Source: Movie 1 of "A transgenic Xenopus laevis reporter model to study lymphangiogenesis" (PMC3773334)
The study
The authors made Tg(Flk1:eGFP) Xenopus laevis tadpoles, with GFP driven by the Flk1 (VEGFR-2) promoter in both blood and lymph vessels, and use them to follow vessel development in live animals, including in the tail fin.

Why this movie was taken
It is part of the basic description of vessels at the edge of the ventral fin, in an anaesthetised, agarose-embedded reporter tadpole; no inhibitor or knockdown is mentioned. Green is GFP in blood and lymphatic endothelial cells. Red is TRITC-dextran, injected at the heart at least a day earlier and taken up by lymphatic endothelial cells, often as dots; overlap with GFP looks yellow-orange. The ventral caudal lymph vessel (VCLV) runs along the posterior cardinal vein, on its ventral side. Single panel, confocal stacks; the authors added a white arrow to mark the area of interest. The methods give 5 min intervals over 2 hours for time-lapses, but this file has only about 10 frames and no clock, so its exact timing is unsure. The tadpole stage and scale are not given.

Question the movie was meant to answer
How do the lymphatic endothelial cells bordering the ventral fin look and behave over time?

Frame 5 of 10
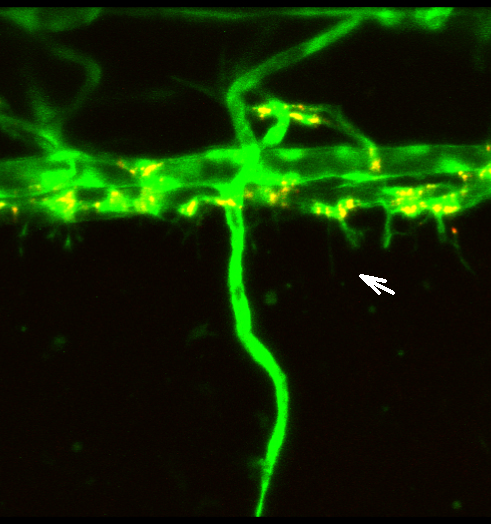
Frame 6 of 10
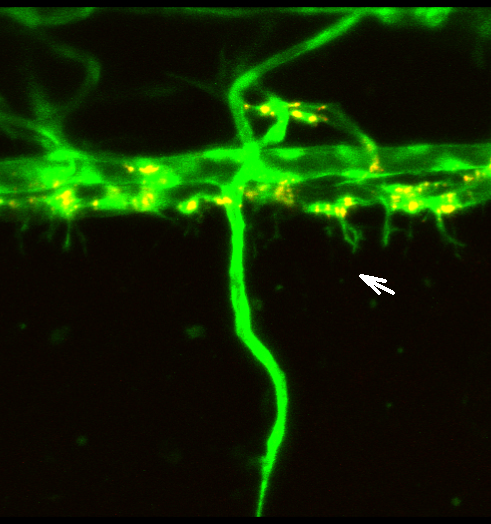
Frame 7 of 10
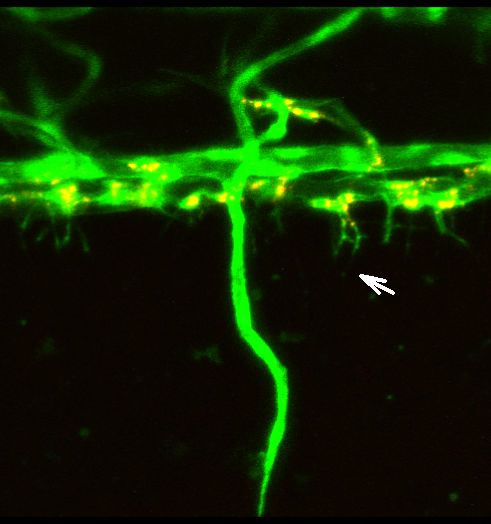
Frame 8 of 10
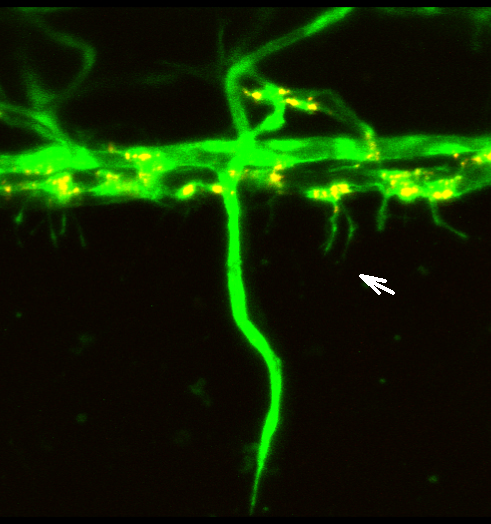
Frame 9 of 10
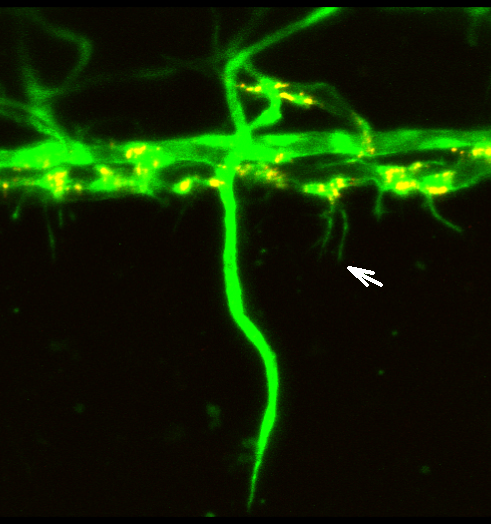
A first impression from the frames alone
Short venous side branch swells and appears to narrow at its junction with the vein. Seen: in frames 1-4 this branch is a fairly smooth, even tube with a broad root. From about frame 6 it becomes hooked, gains a bulge on one side near the vein, and by frames 8-10 its root tapers to the junction. Dextran-loaded cells sit on its outer end. Known: vessels can regress by narrowing and cell retraction, and lymphatic progenitors in zebrafish can leave veins as sprouts that later separate. Inference: the branch could be pruning, with cell content gathering in a bulge, or separating from the vein with the lymphatic cells on it. A migrating nucleus or a local lumen dilation is also possible. The background does not describe this change, and its gradual build-up argues against a single-frame artefact.

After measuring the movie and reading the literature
A vein's side branch bulges without clear pinching
In one living tadpole tail, a short side branch of a vein bends and gains a one-sided bulge over ten frames, but its root was already narrow at the start and thins by at most about 1-2 pixels, so the movie does not show it pinching off.

What cannot be tested comes first. The file is a projection with saturated green, no nuclear marker and no flow tracer, and the paper has no other movie. So neither cause nor perfusion can be decided, and everything here concerns one branch in one tadpole.

The branch leaves the junction of an intersomitic vessel with the posterior cardinal vein, and dextran-loaded lymphatic cells lie across its outer end. The first reader saw it swell, hook and narrow at its root, and proposed pruning or separation.

The swelling is seen. After registration on the junction, the lower limb widens from 14.0 to about 18 pixels; all eight frames from frame 3 exceed the first two, at four of four thresholds. The right-hand edge moves out by about 8 pixels while the left-hand edge moves by about 1. It begins in frames 3-5, earlier than reported, and persists.

Closure of the root is not seen. The root is a neck from the first frame, with a minimum of 9.0 pixels against 8.0 in the last, or 8.0 against 8.2 with a relative threshold. The method would have detected a 2 pixel loss, as an artificial narrowing showed. Some numbers go the other way: the median root width at one threshold falls from 8.9 to 7.1 pixels, and the last frame has the narrowest scanned root and the joint-lowest bridge brightness. But that brightness is highest in frame 9, and no frame of ten shows a break. A slight thinning is therefore possible; progressive pinching is not shown.

A second caution: the intersomitic vessel also widens in projection, from 10.5 to 16.5 pixels by frame 5, before returning to 12.0. Tilt or a general change in filling may explain part of the bulge, although the bulge stays afterwards. In-plane correction does not remove it; rotation in depth remains open.

The likeliest cause, inferred only, is a cell body or nucleus shifting, or lumen dilation, at a bend. Lymphatic dots advance towards the intersomitic vessel in the same frames, with reversals; a pull is untested.

The source paper uses the movie for filopodia, and none of its four figures or the supplement describes this change. Nucleus migration and pruning in small veins are known from zebrafish. What remains is a small, real, unexplained shape change, and it scores low.

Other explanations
(1) View change or tissue tilt. FOR: drift to about 37 px, vertical scale down about 3%, intersomitic vessel apparent width +57% by frame 5 then back. AGAINST: bulge remains when that width returns to 12.0; the upper limb changes weakly (11.8 to 14.0 at level 130, slope 0.09 px/frame against 0.46 for the bulge); in-plane affine correction leaves the edge shift, but that test cannot exclude rotation in depth. About 35%. (2) Early pruning or separation. FOR: a neck exists; median root width falls about 0.6-1.8 px depending on threshold; frame 10 is narrowest or near-narrowest in some measures. AGAINST: minimum root width hardly changes, bridge brightness is highest in frame 9, and no break occurs in 10 of 10 frames. Flow and lumen untested. About 10%. (3) Pull by dextran-loaded cells. FOR: leading red edge moves from x=260 to 228 in the same frames, with reversals (228 in frame 7, 235 in frame 8). AGAINST: timing only; force untested. About 5%. (4) Display scaling alone: unlikely, as the bulge is seen with a relative threshold too, though saturation caps the peak.

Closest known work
Nearest opened: PMC8318303 (passages), zebrafish caudal vein pruning with nucleus migration and stenosis of small venous branches. Same: local shape change in a small venous branch. Differs: nuclei labelled, branch regresses; here neither is shown. PMC4401649 (opened, passages): zebrafish subintestinal vein pruning, lumen collapse often next to the nucleus, last link breaks. PMC4401640 (opened, passages): stenosis, retraction, resolution in mouse retina and zebrafish. Both differ because no stenosis to closure or break is measured here. PMC8205915 and PMC7904002 (search openings only; not opened): zebrafish secondary sprouting. What is left as new: only an undescribed bulge in one frog tail branch, a descriptive case with unknown cause.

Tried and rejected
The traced path strayed below the root in frames 3-5, so those values were dropped and replaced by a fixed axis, on which frame 4 (and frames 4-5 at level 110) still merge with neighbouring signal. Level-200 root widths reach 0 in frames 5, 6 and 10 because the neck is dimmer than that level in the scanned sections. PCV lower-edge values were contaminated by lymphatic signal. Affine correction did not remove the bulge but cannot test rotation in depth. My first submission called the root width constant; a check narrows this to no strong narrowing, since one median measure falls by 1.8 px. It also said the rest of the branch was unchanged; the upper limb widens slightly.

